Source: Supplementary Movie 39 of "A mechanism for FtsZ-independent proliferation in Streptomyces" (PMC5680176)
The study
Streptomyces are bacteria that grow as branching hyphae. The authors deleted ftsZ, the central cell division gene, and use time-lapse microscopy to study what happens to the hyphae and to small pieces of them after mechanical or enzymatic damage.

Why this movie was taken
It belongs to a set (Movies 36-40) following DivIVA, a protein of the hyphal growth machinery, in mechanically made ΔftsZ fragments or wild-type spores. This one is most likely a ΔftsZ fragment, judging from the movie order and the rod-shaped starting cell; its own description was not available. Cells carry DivIVA-mCherry (red, 500 ms exposure) and grow in TSB medium in a CellASIC ONIX microfluidic chamber at about 32 °C. Single panel; the blue image is presumably the transmitted-light channel, with cells dark. The large dark round object is not identified. There are 7 frames and no printed clock; the methods give 5-15 min between images in general. The magenta scale bar is probably 5 µm (from the matching figure).

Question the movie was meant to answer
Where is the DivIVA-mCherry signal in the cell over time, and how does it relate to any change in cell shape?

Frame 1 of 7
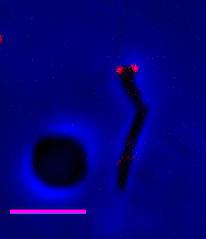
Streptomyces hyphae grow at their tips, where DivIVA self-assembles on the strongly curved membrane and recruits the machinery that inserts new peptidoglycan. The older side wall stays comparatively inert, and new branches start where DivIVA clusters form on it. FtsZ is needed for cross-walls, but a ΔftsZ hypha is not necessarily one open tube: in S. coelicolor, hyphae lacking FtsZ still carry cross-membranes, which may explain why broken pieces survive (PMC4909990). If this cell is, as is likely, a mechanically made ΔftsZ fragment, it must have resealed after breaking and may have lost its original tip. The movie then asks where such a piece places DivIVA, and whether shape change follows from that site.

The fragment is now a thin, bent rod, roughly 8 µm long if the bar is 5 µm, and it is already polarised. DivIVA-mCherry is concentrated in two foci about 1 µm apart, at the two corners of one blunt, slightly flared end. They could mark two growth sites being set up on a broken end, or a tip cluster that has split; one frame cannot separate these. The opposite end has no focus, but weak DivIVA patches lie on the rod and its edge nearly 2 µm short of it, several times brighter than most of the rod, so they are probably small clusters. The small bulge at the bend carries no clear DivIVA, so it is not evidently a branch site.

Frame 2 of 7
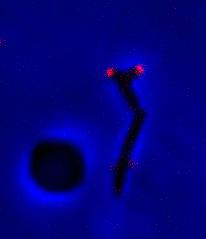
The fragment is now growing from two tips at the same end: each DivIVA focus sits at the outer end of a short new arm, turning the flared end into a T. The foci have moved from about 1 to nearly 2 µm apart, so each arm gained roughly 0.5 µm, allowing for drift of the whole field. The near-equal gain suggests that the two sites have similar wall-building capacity. The wall between them carries no clear focus and has not bulged, and the bend and the rest of the rod kept their shape. This fits polar growth, with DivIVA probably keeping wall synthesis at each tip; whether the foci arose separately or by splitting remains open.

The weak DivIVA patches toward the far end have separated onto the two flanks of the rod. They moved outward by about 0.3 and 0.5 µm, and the stronger one now lies just beyond the dark side wall. Short outgrowths may therefore have begun, although no stub can be resolved beneath the faint signal. The far pole has not moved relative to the rod.

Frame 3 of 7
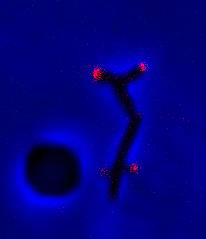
The fragment has opened a second growth zone: the weak DivIVA patches near its far end were clusters at future branch sites, present on the rod wall before any outgrowth could be seen. The stronger one has condensed and now caps a short side branch, moving about 0.4 µm farther out after allowing for drift. The fainter one on the opposite flank remains diffuse and moved about 0.25 µm, with only a hint of a stub beneath it. The better-condensed cluster thus leads the longer outgrowth. This order fits the known role of DivIVA in marking branch sites: in S. coelicolor, foci are present at new branch points before outgrowth (PMC3297577).

Both arms of the T kept extending, by about 0.6 µm each, with DivIVA still at their ends. One focus is now dimmer than the other, yet its arm grew no less, so brightness is not a simple gauge of growth rate; focus may also contribute.

The far pole itself still lacks DivIVA and did not lengthen. The bend shows a faint new speckle, too weak to call a cluster.

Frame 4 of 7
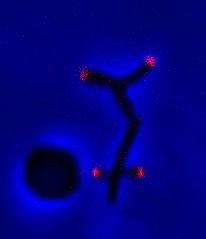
The fragment now grows from four tips, and the faint DivIVA cluster near the far end has proved to be a working branch site. It has condensed into a compact focus on a thin dark stub, nearly opposite the first side branch. After allowing for drift, both side-branch foci moved outward by about 0.5 µm and the two T-arm foci by about 0.8 µm. The older arms therefore did not slow as new tips appeared, so there is no sign that the four sites compete for wall precursors. They may draw on one cytoplasm, but cross-membranes can divide hyphae that lack FtsZ (PMC4909990), and nothing here shows whether the fragment is divided.

The T-arm foci have swapped brightness: the dimmer is now the brighter, yet both arms gained almost equally. This strengthens the view that momentary focus intensity is a poor gauge of growth rate.

The spacing between fork and bend is unchanged, and the far pole, still without DivIVA, has not clearly lengthened. The speckle at the bend has not developed into a cluster. Elongation remains confined to DivIVA-capped tips, as expected for polar wall synthesis.

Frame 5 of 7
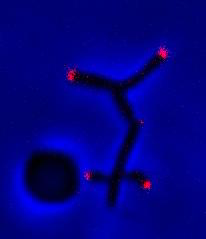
The fragment is probably setting up a fifth growth site. DivIVA has gathered into a small, dim focus on the outer flank of the bend, where earlier frames showed only a speckle. The focus sits on the end of the small wall bulge that has been there since the start, and the bulge itself has not measurably grown. Here a local shape difference was visible before any clear DivIVA, unlike at the two side branches, whose clusters lay on a smooth-looking wall. The bulge could be a stalled or damaged branch start, or simply a kink in the wall.

The four established tips kept extending. After allowing for drift, the T-arm foci advanced by about 0.9 and 1.1 µm, and the side-branch foci by about 0.5 and 0.7 µm. One side branch has turned sharply toward the far pole, with DivIVA at its new leading end, while its older part stayed in place. Its wall-building zone has evidently changed direction, perhaps because DivIVA became off-centre at the tip or because the branch met resistance; no obstacle is visible there.

The far pole still has no DivIVA focus and has not clearly lengthened.

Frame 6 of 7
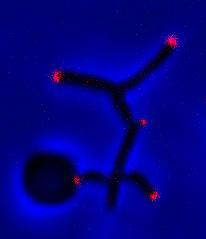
The fragment has consolidated its fifth growth site. DivIVA at the outer flank of the bend has condensed from a dim patch into a compact, brighter focus. It has moved about 0.3 µm farther from the rod, with a faint dark shoulder beneath it, so outgrowth is probably just starting from the old bulge. In other Streptomyces hyphae, branches tend to emerge on the outer side of curves (PMC3297577), so the bend may favour recruitment through its wall geometry, but one site cannot show that.

The four older tips kept extending, by about 0.7-1.1 µm each after allowing for drift, so no slowing is evident. The second side branch has now curved slightly toward the far pole too, and its DivIVA focus overlaps the edge of the round object, which is probably a fixed pillar of the chamber. Contact might have deflected it, but its partner turned in open medium, so an obstacle is not required.

Weak specks persist along one T arm; they could be small DivIVA clusters, though no outgrowth is visible. The far pole remains without a clear focus and has not measurably lengthened.

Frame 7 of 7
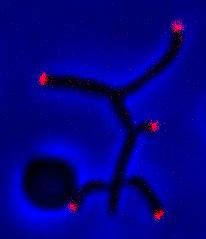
The fragment now grows from five DivIVA-capped tips. The DivIVA focus at the bend has moved about 0.7 µm outward after allowing for drift, on a clearly resolved side branch. All three side branches thus showed DivIVA before clear elongation, although at the bend a small bulge was there before the DivIVA.

The older hyphae lengthened by roughly 0.8-1.5 µm, so a fifth growth site still causes no evident slowing. The fastest is the T arm that curved in open medium. The branch at the probable pillar gained only about 0.8 µm in length, although its focus was displaced by about 1.5 µm: its existing shaft swung toward the far pole by more than half a micrometre, and the tip now lies farther along the pillar's edge. Growth against the pillar probably pushed the thin branch aside, so this change of direction was largely bending of a flexible hypha, not only redirected wall synthesis. DivIVA nevertheless stayed at its leading end.

The original rod kept its length, and the far pole still lacks a DivIVA focus and has not grown. The specks along the T arm have not condensed. In this fragment, hyphae lengthened only at DivIVA sites; the movie shows that association, while causality rests on other work.

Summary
Streptomyces hyphae lengthen at tips where DivIVA gathers and, from other work, recruits the machinery for new wall; DivIVA clusters on the side wall start branches. This fragment, probably a mechanically made ΔftsZ piece, turned from a bent rod into a five-tipped branched cell. With no clock, the six intervals span roughly 30-90 min.

In frame 1, DivIVA-mCherry marked both corners of one end, with weak patches near the other. The corners grew into the two arms of a T (frames 2-3). The patches moved outward from frame 2 and became foci capping two nearly opposite side branches (frames 3-4). A focus formed on a bulge at the bend by frame 5 and led a fifth branch by frame 7. The original rod stayed about 8 µm long, while new arms and branches reached about 18 µm in total. Older tips did not visibly slow as others joined. Some turned in open medium; the branch touching a probable chamber pillar was bent aside, shaft included (frame 7). The DivIVA-free pole did not grow.

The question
DivIVA-mCherry sits mainly in compact foci at the growing tips, and all clear lengthening occurred there. Frames 2-7 show foci moving outward with their tips. Frame 1 shows weak clusters on the wall before the side branches, and frames 5-7 show a focus before the bend branch elongated, though a small bulge without clear DivIVA was already there in frame 1. The far pole never held a clear focus.

The movie answers clearly where DivIVA is and that it accompanies outgrowth. It answers only partly whether DivIVA comes first, and cannot show cause. Not every shape change was growth: the branch at the pillar also bent. Strain identity is inferred, and the original breakage was not filmed.

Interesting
First, two branch sites formed almost opposite each other, about 0.4 µm apart along the rod (frames 1-4). One cluster may have divided, or a local wall or membrane mark may have attracted both. In S. coelicolor most branch foci are left behind by a splitting tip focus (PMC3297577), so these could predate the breakage. It is one case; faster imaging from the moment of breakage would test this.

Second, the bulge at the bend preceded clear DivIVA and later branched, yet the curved far pole stayed inert. Curvature may help recruit DivIVA without being sufficient; the pole could lack a suitable wall or membrane after breakage. A fragment in Movie 37 also kept one inert end in the frames examined, whereas both ends of the cell in Movie 38 grew. I am moderately sure of the order, since dim DivIVA could be missed. Bending hyphae in shaped microchannels would test it.

Third, summed tip extension rose from about 1 µm in the T arms alone to over 4 µm per interval. More tips explain part of this, but each older tip also sped up, one T arm from about 0.5 to at least 1.3 µm. Established S. coelicolor tips extend at roughly constant speed (PMC3297577), so these may be maturing tips, a growing cell or recovery from damage. This assumes evenly spaced frames; timed tracking of damaged and intact hyphae would separate these.

